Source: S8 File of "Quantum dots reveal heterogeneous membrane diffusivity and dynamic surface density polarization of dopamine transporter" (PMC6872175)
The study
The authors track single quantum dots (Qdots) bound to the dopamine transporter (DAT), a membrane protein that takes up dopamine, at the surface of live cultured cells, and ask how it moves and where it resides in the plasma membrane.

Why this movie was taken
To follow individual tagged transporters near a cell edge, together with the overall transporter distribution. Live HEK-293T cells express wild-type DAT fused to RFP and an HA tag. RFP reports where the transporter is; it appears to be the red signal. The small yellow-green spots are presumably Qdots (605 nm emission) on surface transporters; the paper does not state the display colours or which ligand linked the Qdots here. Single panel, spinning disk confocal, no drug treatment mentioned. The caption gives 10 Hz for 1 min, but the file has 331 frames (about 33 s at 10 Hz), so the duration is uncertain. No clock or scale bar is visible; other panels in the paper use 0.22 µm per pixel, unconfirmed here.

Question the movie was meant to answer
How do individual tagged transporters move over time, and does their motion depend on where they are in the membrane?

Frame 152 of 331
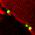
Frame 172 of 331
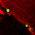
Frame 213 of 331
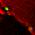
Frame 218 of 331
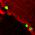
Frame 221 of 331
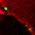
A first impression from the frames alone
The tagged transporter approaches, stops and leaves along the rim of an RFP-poor gap, stopping where the patch seems to join the cell body. In the sampled frames the Qdot reaches the gap's rim by about frames 133-142. It stays at its inner end in frames 152-208, then shifts along the rim in frames 213-227 and never clearly crosses to the DAT-rich patch. The notes treat the hold as closeness to the edge, but the stop is more specific: it lies near the junction between a possible protrusion and the cell body. If the gap is bare coverslip between a fold or protrusion and the body, its inner end would be saddle-shaped membrane, with opposite curvatures in two directions. Inference: saddle curvature or a cortical actin bundle at the protrusion base could slow DAT and act as a gate to the patch. Convex edge curvature, the usual suggestion, would be a different mechanism. One visit by one molecule cannot separate this from chance.

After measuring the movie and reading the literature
A tagged transporter pauses beside a dark spot
One tagged dopamine transporter slowed about twelve-fold for 57 video frames near a round dark spot by the cell edge and then left, much as the authors already describe, and nothing in the movie shows that the shape of the membrane there caused it.

The dopamine transporter (DAT) gathers at edges and protrusions of cultured cells. The first reader proposed that one tagged DAT stopped at a saddle-shaped junction, at the inner end of an RFP-poor gap, which might gate entry to a DAT-rich patch. The tests that this needs (a membrane dye, three-dimensional shape, many visits) cannot be run on these files. What can be tested weighs against it.

The stop is real. During frames 152-208 diffusion falls to 0.006 µm2/s, from 0.07-0.09 before, and recovers to 0.058 (nominal 10 Hz and 0.22 µm per pixel). Free diffusion at the mobile rate did not reproduce it and the cell did not drift. Simulated compression did not pin the spot.

The place was misread. This one molecule made three stops. The long one lies 2.5 px from the gap; only the short one at 213-227 is on its rim (0.6 px); a tighter one at 15-27 is 13 px away in ordinary membrane. Stopping is therefore not peculiar to the gap. The dot never reaches the bright patch, but one turn-back cannot show a gate.

What the stops share is weaker than I first thought. Slow frames lie nearer the outer edge in both RFP-DAT movies, one track each. They have more RFP in this movie but not in S9, where my earlier value was contaminated by the dot's own red light. The dot here also crossed equally RFP-rich pixels in 18 frames without stopping. Reversible pauses were common in S1 for DAT (114 of 184 mobile tracks) and also occurred in S7 for the D2 receptor (58 of 212), though crowding makes these counts rough. I put ordinary edge retention at 55% and a pause unrelated to place at 30%.

The geometry is unresolved. Published frames in Fig 8a show a rounded dark disc with a thin red rim and a bright crescent: a hole, vacuole, bleb or fold. Actin is disfavoured only by population averages.

The authors already show this event as transient trapping in Fig 8a, report slower DAT at edges in Table 1 and propose curvature coupling. Their displayed frames end before the rim shift and departure. Among papers I opened, PMC5511133 ties DAT to curved membrane and PMC8185649 places WAVE at saddle-shaped necks; neither describes a DAT gate. What remains new is a detail of one visit, with cause and mechanism untested.

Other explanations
1. Pause unrelated to place (brief binding, endocytic site, nanodomain): about 30%. For: the pause at 15-27. Reversible holds are common: in S1 (DAT) 114 of 184 mobile tracks, and in S7 (D2 receptor, thinned to about 8 Hz) 58 of 212, so pausing is not peculiar to DAT or to this place. Limiting to isolated spots leaves only 4 of 11 and 1 of 6, too few to compare, and linking in crowded fields is unreliable. Against: edge proximity in both movies.

2. Projection: motion on a steep wall of a fold, bleb or vesicle looks slow from above. About 8%. For: x spread at noise level while y varies. Untested: no z data.

3. Saddle curvature gating the patch: about 4%. For: turns back without entering; the S9 hold is in a corner beside a bright patch, closest 2.9 px to its centre. Against: no protrusion base is resolved; Fig 8a shows a rounded dark disc with a thin red rim; only 1 of 3 stops is on the rim. Tests needed and not possible here: membrane dye, 3D shape, many visits.

4. Cortical actin bundle: about 3%. Against: latrunculin B changed neither edge enrichment nor D; these are population averages, and local actin was not imaged.

5. Drift or codec artefact: under 1%.

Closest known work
PMC6872175 (opened; text passages and figures): nearest. Same movie, same trapping, curvature proposed. Left over: the gap, the rim shift at 213-227 and the departure, all from one visit.

PMC5511133 (opened, passages): DAT enriched in filopodia and cell edges, dependent on outward-facing conformation, linked to high curvature. Differs: no single-molecule stops.

PMC8185649 (opened, passages): WAVE complex at saddle-shaped necks of membrane invaginations. Same geometry as the proposal. Differs: an actin regulator, not a transporter gate.

PMC12921695 (opened; no match for curvature, cell edge or protrusion): Qdot tracking of DAT A559V.

PMC5622129 (abstract only): DAT in cholesterol-dependent nanodomains, a possible cause of pauses.

PMC5799302 (abstract only): yeast transporters trapped at eisosome edges; a different system.

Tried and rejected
Rejected: noise, duplicate frames, drift and Brownian chance, compression pinning.

Withdrawn: my claim that S9 holds lie in RFP-rich membrane, which came from Qdot light in the red channel (corrected).

Narrowed: RFP-richness as the reason for stopping, because of fast passages over equally rich pixels and no difference in S9.

Weak: S1 and S7 hold counts; my first S1 count was 151 of 217 mobile tracks over 600 frames, and 114 of 184 over 500 frames.

Searches for saddle or protrusion-base barriers to DAT found no direct report; the search covers open-access titles and abstracts only.

